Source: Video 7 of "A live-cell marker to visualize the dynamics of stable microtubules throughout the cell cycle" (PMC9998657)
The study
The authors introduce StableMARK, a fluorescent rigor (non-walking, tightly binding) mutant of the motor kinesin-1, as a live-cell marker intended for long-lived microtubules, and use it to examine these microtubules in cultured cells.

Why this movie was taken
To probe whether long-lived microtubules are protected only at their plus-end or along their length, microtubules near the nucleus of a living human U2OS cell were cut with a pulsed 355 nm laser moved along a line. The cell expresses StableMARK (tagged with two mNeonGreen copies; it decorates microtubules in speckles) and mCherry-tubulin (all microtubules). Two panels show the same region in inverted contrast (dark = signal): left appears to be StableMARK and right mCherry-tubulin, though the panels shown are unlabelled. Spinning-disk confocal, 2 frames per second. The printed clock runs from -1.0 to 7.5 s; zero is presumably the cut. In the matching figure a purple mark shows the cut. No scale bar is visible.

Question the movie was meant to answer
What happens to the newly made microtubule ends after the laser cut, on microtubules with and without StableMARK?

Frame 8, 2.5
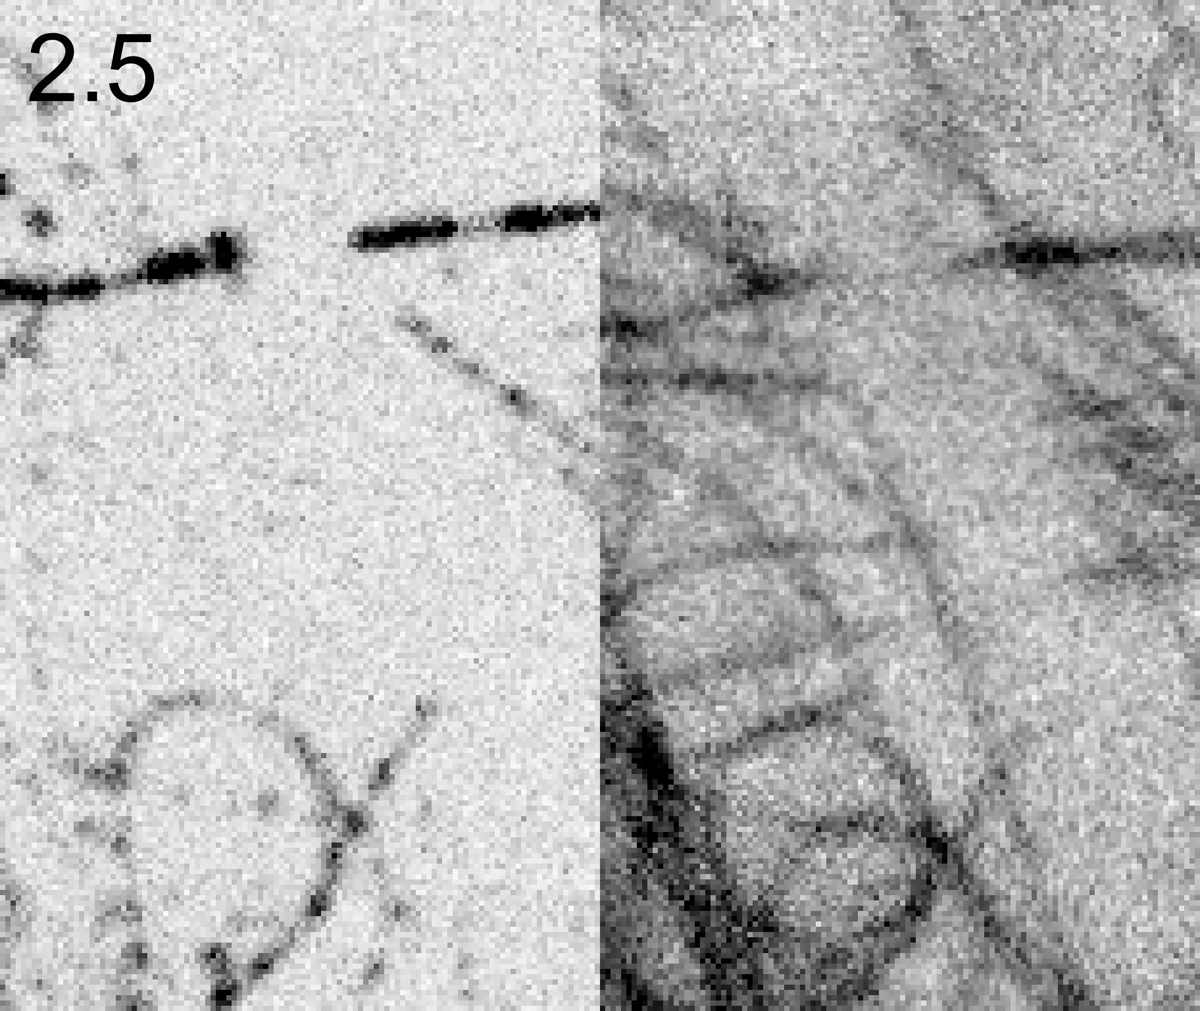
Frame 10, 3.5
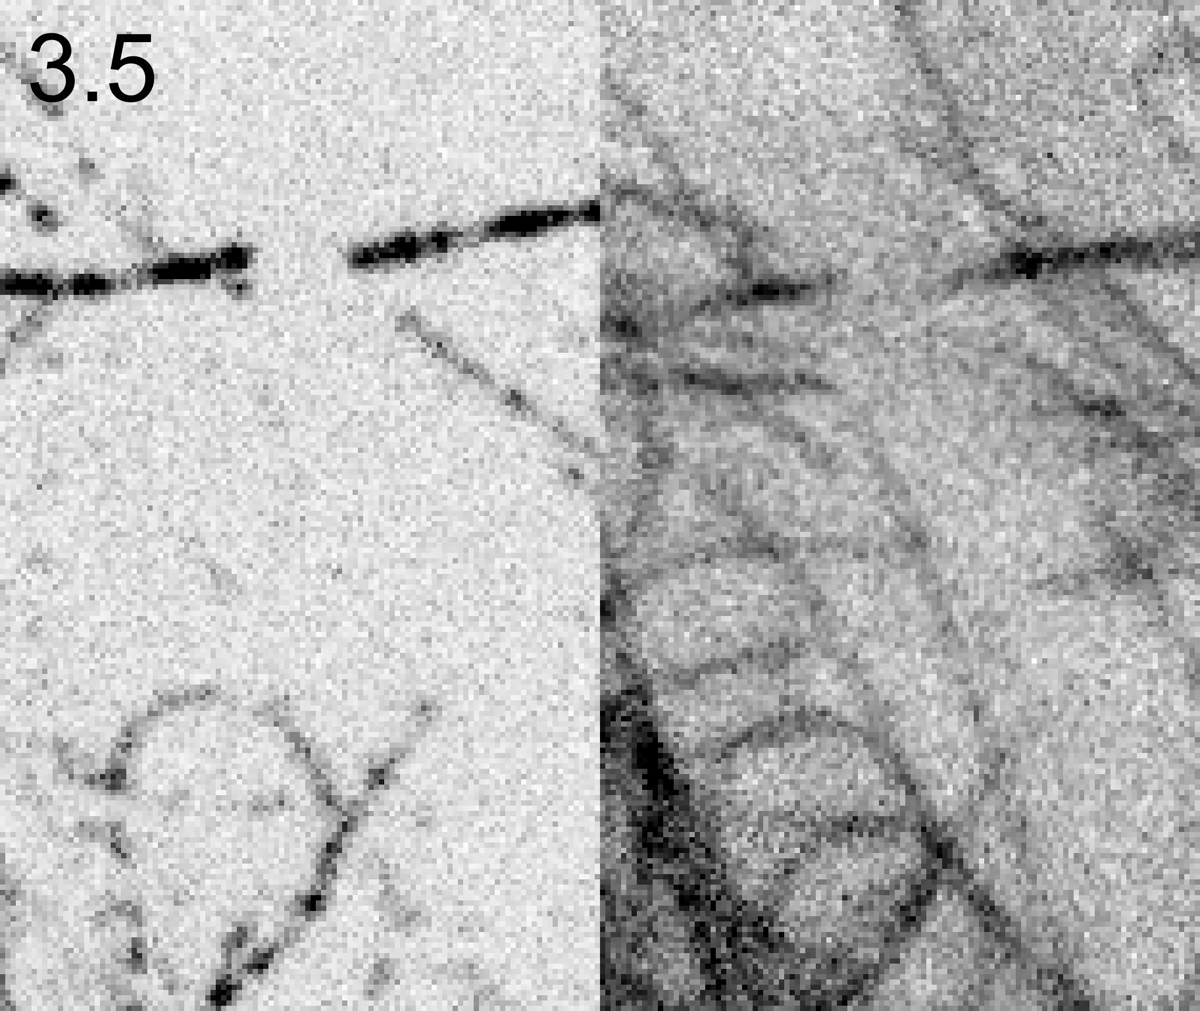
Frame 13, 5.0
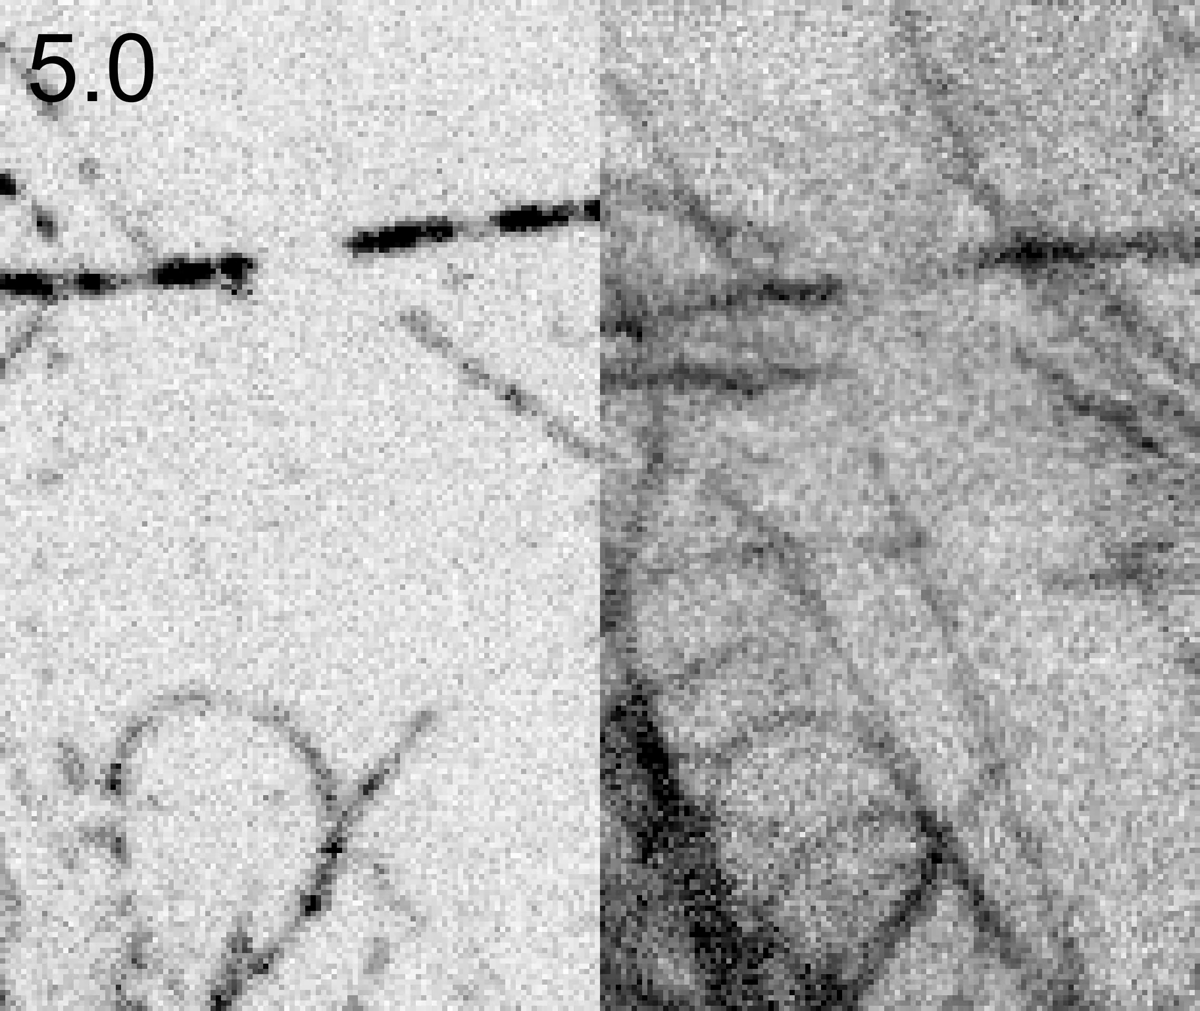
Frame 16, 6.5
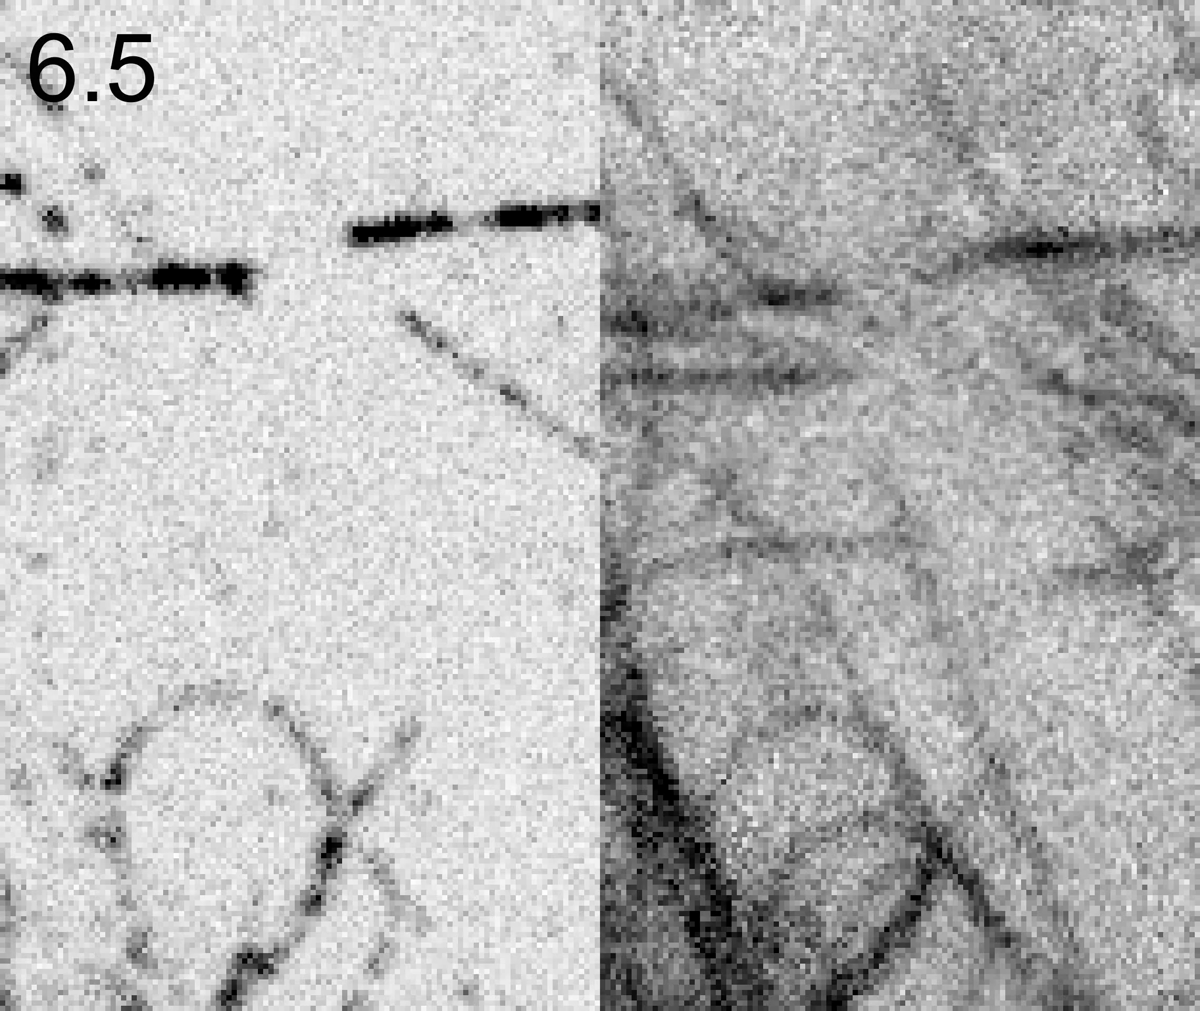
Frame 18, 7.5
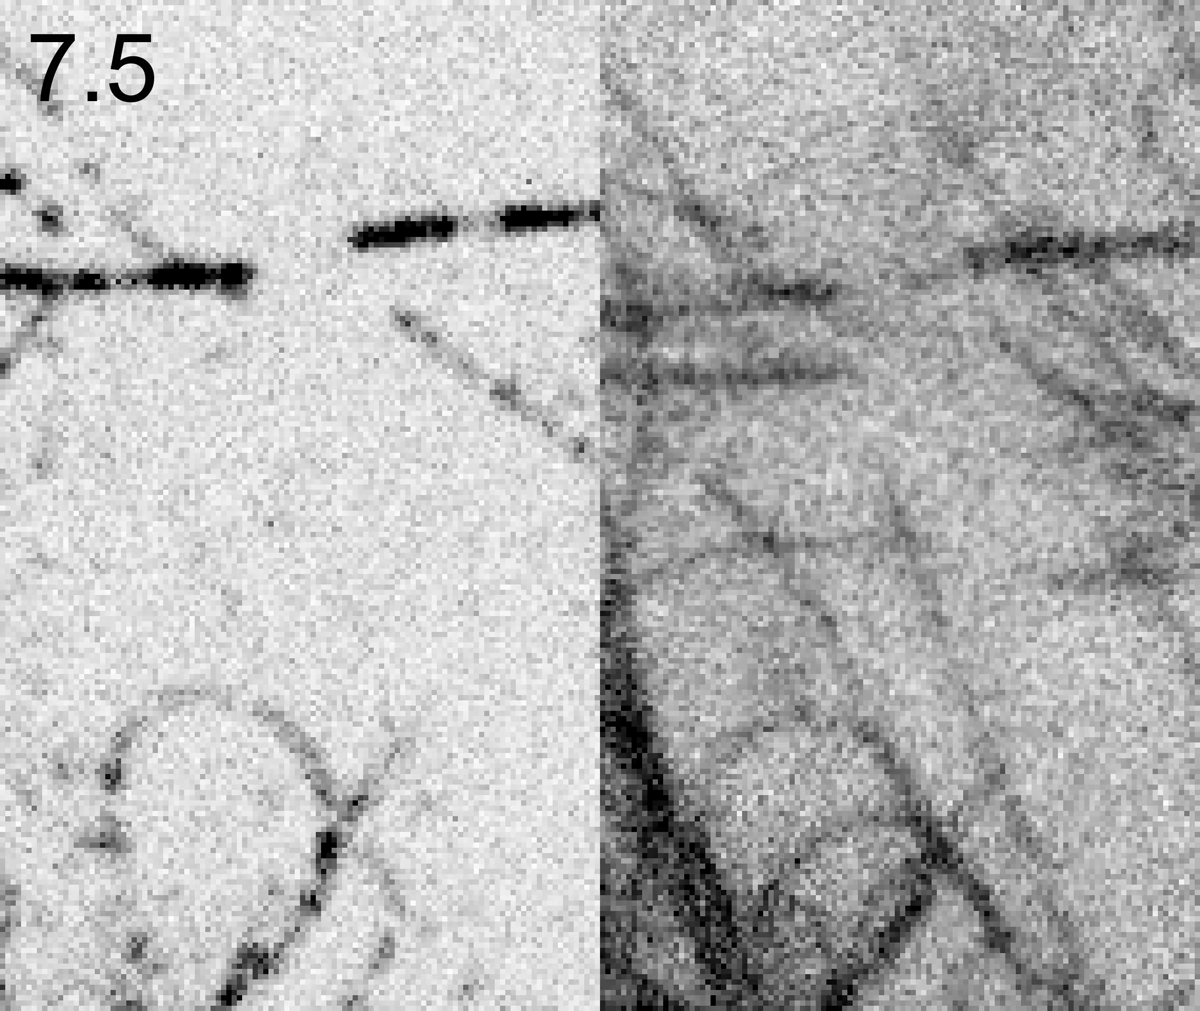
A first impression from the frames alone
A faint tubulin line with no matching StableMARK may extend past a protected end. Frames: a weak mCherry-tubulin line appears intermittently ahead of this end from about 3.0 to 4.0 s and again from 5.0 to 7.5 s. In some frames it seems to reach several tenths of a micrometre beyond the last StableMARK. The notes recognise it only from 6.0 s. Inference: a protected cut end might seed new lattice quickly, and the new part would stay undecorated because rigor motor has not bound it or does not prefer it. This would be a direct view of an old-to-new lattice boundary. Another thin microtubule entering the gap, or noise, could give the same line.

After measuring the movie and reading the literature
Unmarked tubulin line appears beyond a protected end
About three seconds after a laser cut, a faint tubulin line lacking the long-lived marker appeared ahead of one of four marked cut ends in one cell, and it may be new growth from that end or another thin microtubule lying beside it.

The test that would settle the cause, EB3 or polarity imaging on an isolated cut microtubule, cannot be run on this material. What follows is one end of four marked cut ends examined, in one cell.

SEEN. After the cut, the heavily StableMARK-decorated ends persist, as the authors report. The panels are displaced by 4-5 pixels, so I registered them and aligned frames to the StableMARK tip. For the first 3 s tubulin ahead of the right tip equals empty gap. Over frames 9-18 it is 21 grey levels above its flanks; 400 overlapping random placements give -0.6 +/- 5.8 and 12 fixed tiles at most 9.4. StableMARK is flat there. The line is evident from about frame 10, not frame 9, is 0.1-0.6 um long, and is as bright as lightly marked single-looking filaments nearby. It is visible, unremarked, in Fig 6B. The other three marked cut ends show nothing comparable (2, 4 and 4 grey levels).

INFERRED. Between frames 8 and 13 the edge advances at about 0.15-0.2 um/s, close to the paper's growth rate of about 0.19 um/s. That suits polymerisation but not which microtubule is polymerising. In frames 10-13 the line is collinear with the tip (0.4 px) and tubulin behind the tip is unchanged, as end-on growth predicts. In frames 14-18 it lies 2.3 px to one side whichever frame is left out, and tubulin over the first six decorated pixels is higher (429 against 312 and 264) while StableMARK is not. That favours a neighbouring undecorated filament overlapping the tip.

AGAINST that reading: the added tubulin stops six pixels behind the tip, it appears in one step at frame 14, and frame 8 is also high. A neighbour joining near the tip, or refocusing in a crowded bundle, remains possible. I put a neighbour at about 55% and end-on growth at about 30%. A grow-shrink-regrow cycle is not supported, since edge fits disagree where it would occur.

KNOWN. Unmarked growth on marked microtubules is already shown at uncut ends (Video 8, Fig 6D, Fig S5C). Regrowth from CLASP-protected laser-cut ends is known in vitro, and labile domains growing from stable ones are described in axons. Only the laser-made stable end in a living cell would be new, and one ambiguous event does not establish it. Boundary rescue and delayed marker loading are untested.

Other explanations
1. End-on growth from the protected cut end, unmarked (the reader's inference), about 30%. For: collinear to 0.4 px and no added tubulin behind the tip in frames 10-13; edge speed about 0.15-0.2 um/s matches the paper's about 0.19 um/s; Video 8 shows such growth at an uncut end. Against: late 2.3 px offset and added tubulin behind the tip; 0 of 3 other cut ends do it; the paper finds no comet at 92.8% of StableMARK ends. A neighbour growing along the fragment would have the same speed, so speed does not discriminate. The two may also follow one another: end-on first, neighbour later.

2. Pre-existing filament swung or slid into the gap or focus, about 10%. For: fragments rotate and shift by a few px; tubulin steps abruptly at frame 14. Against: the marked tip moves only about 2-3 px along its axis while the line gains about 6 px.

3. Noise, channel offset or scaling, under 5%. Tested by registration and two nulls; also visible in published stills.

4. Bleached uncut lattice or mCherry recovery, under 5%. Gap background does refill from 56 to about 80-87, but 0 of 3 other marked ends regain a line ahead. Return of unmarked cut filaments was judged by eye only, not measured.

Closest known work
Nearest: PMC9998657 (source, opened): undecorated growth from a StableMARK tip and unacetylated stretches on acetylated tips. Same: old marked lattice followed by new unmarked polymer. Differs: natural ends, not laser-made.

PMC7280784 (opened): in vitro, 53% of laser-severed microtubules regrow promptly from the ablation site with CLASP2alpha; with tubulin alone 81% of plus ends depolymerise to the seed. Same: growth from a protected cut end. Differs: purified dynamic microtubules.

PMC4837332 (opened): states, citing Baas and Black 1990, that labile domains elongate from stable domains, and that a break in a stable domain leaves two microtubules able to grow. Differs: neurons, not imaged after a laser cut.

PMC11471893 (opened, keyword passages): StableMARK microtubules have expanded lattices; no cutting passage found.

Left as new, if real: unmarked growth from a laser-made end of a StableMARK microtubule in a living cell. This movie has one candidate and does not establish it.

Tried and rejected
- Panel misregistration as the cause: rejected after measuring the offset.
- Constant growth over all frames: slope -0.42 +/- 0.25 px/s, not convincing.
- Grow/retreat/regrow cycle: edge fits over 16 settings disagree at frames 14 and 18, and the retreat coincides with the abrupt tubulin step behind the tip; dropped.
- Radial search: no leftward peak in frames 3-8; peak near 180-190 degrees in frames 9-13, 200-210 later, against about 190 for the fragment.
- Neighbour running along the whole fragment: not supported, 6-12 px is flat.
- Repeats at other cut ends: 0 of 3.
- Nine literature searches gave no cut-end regrowth study with a stable-lattice marker.

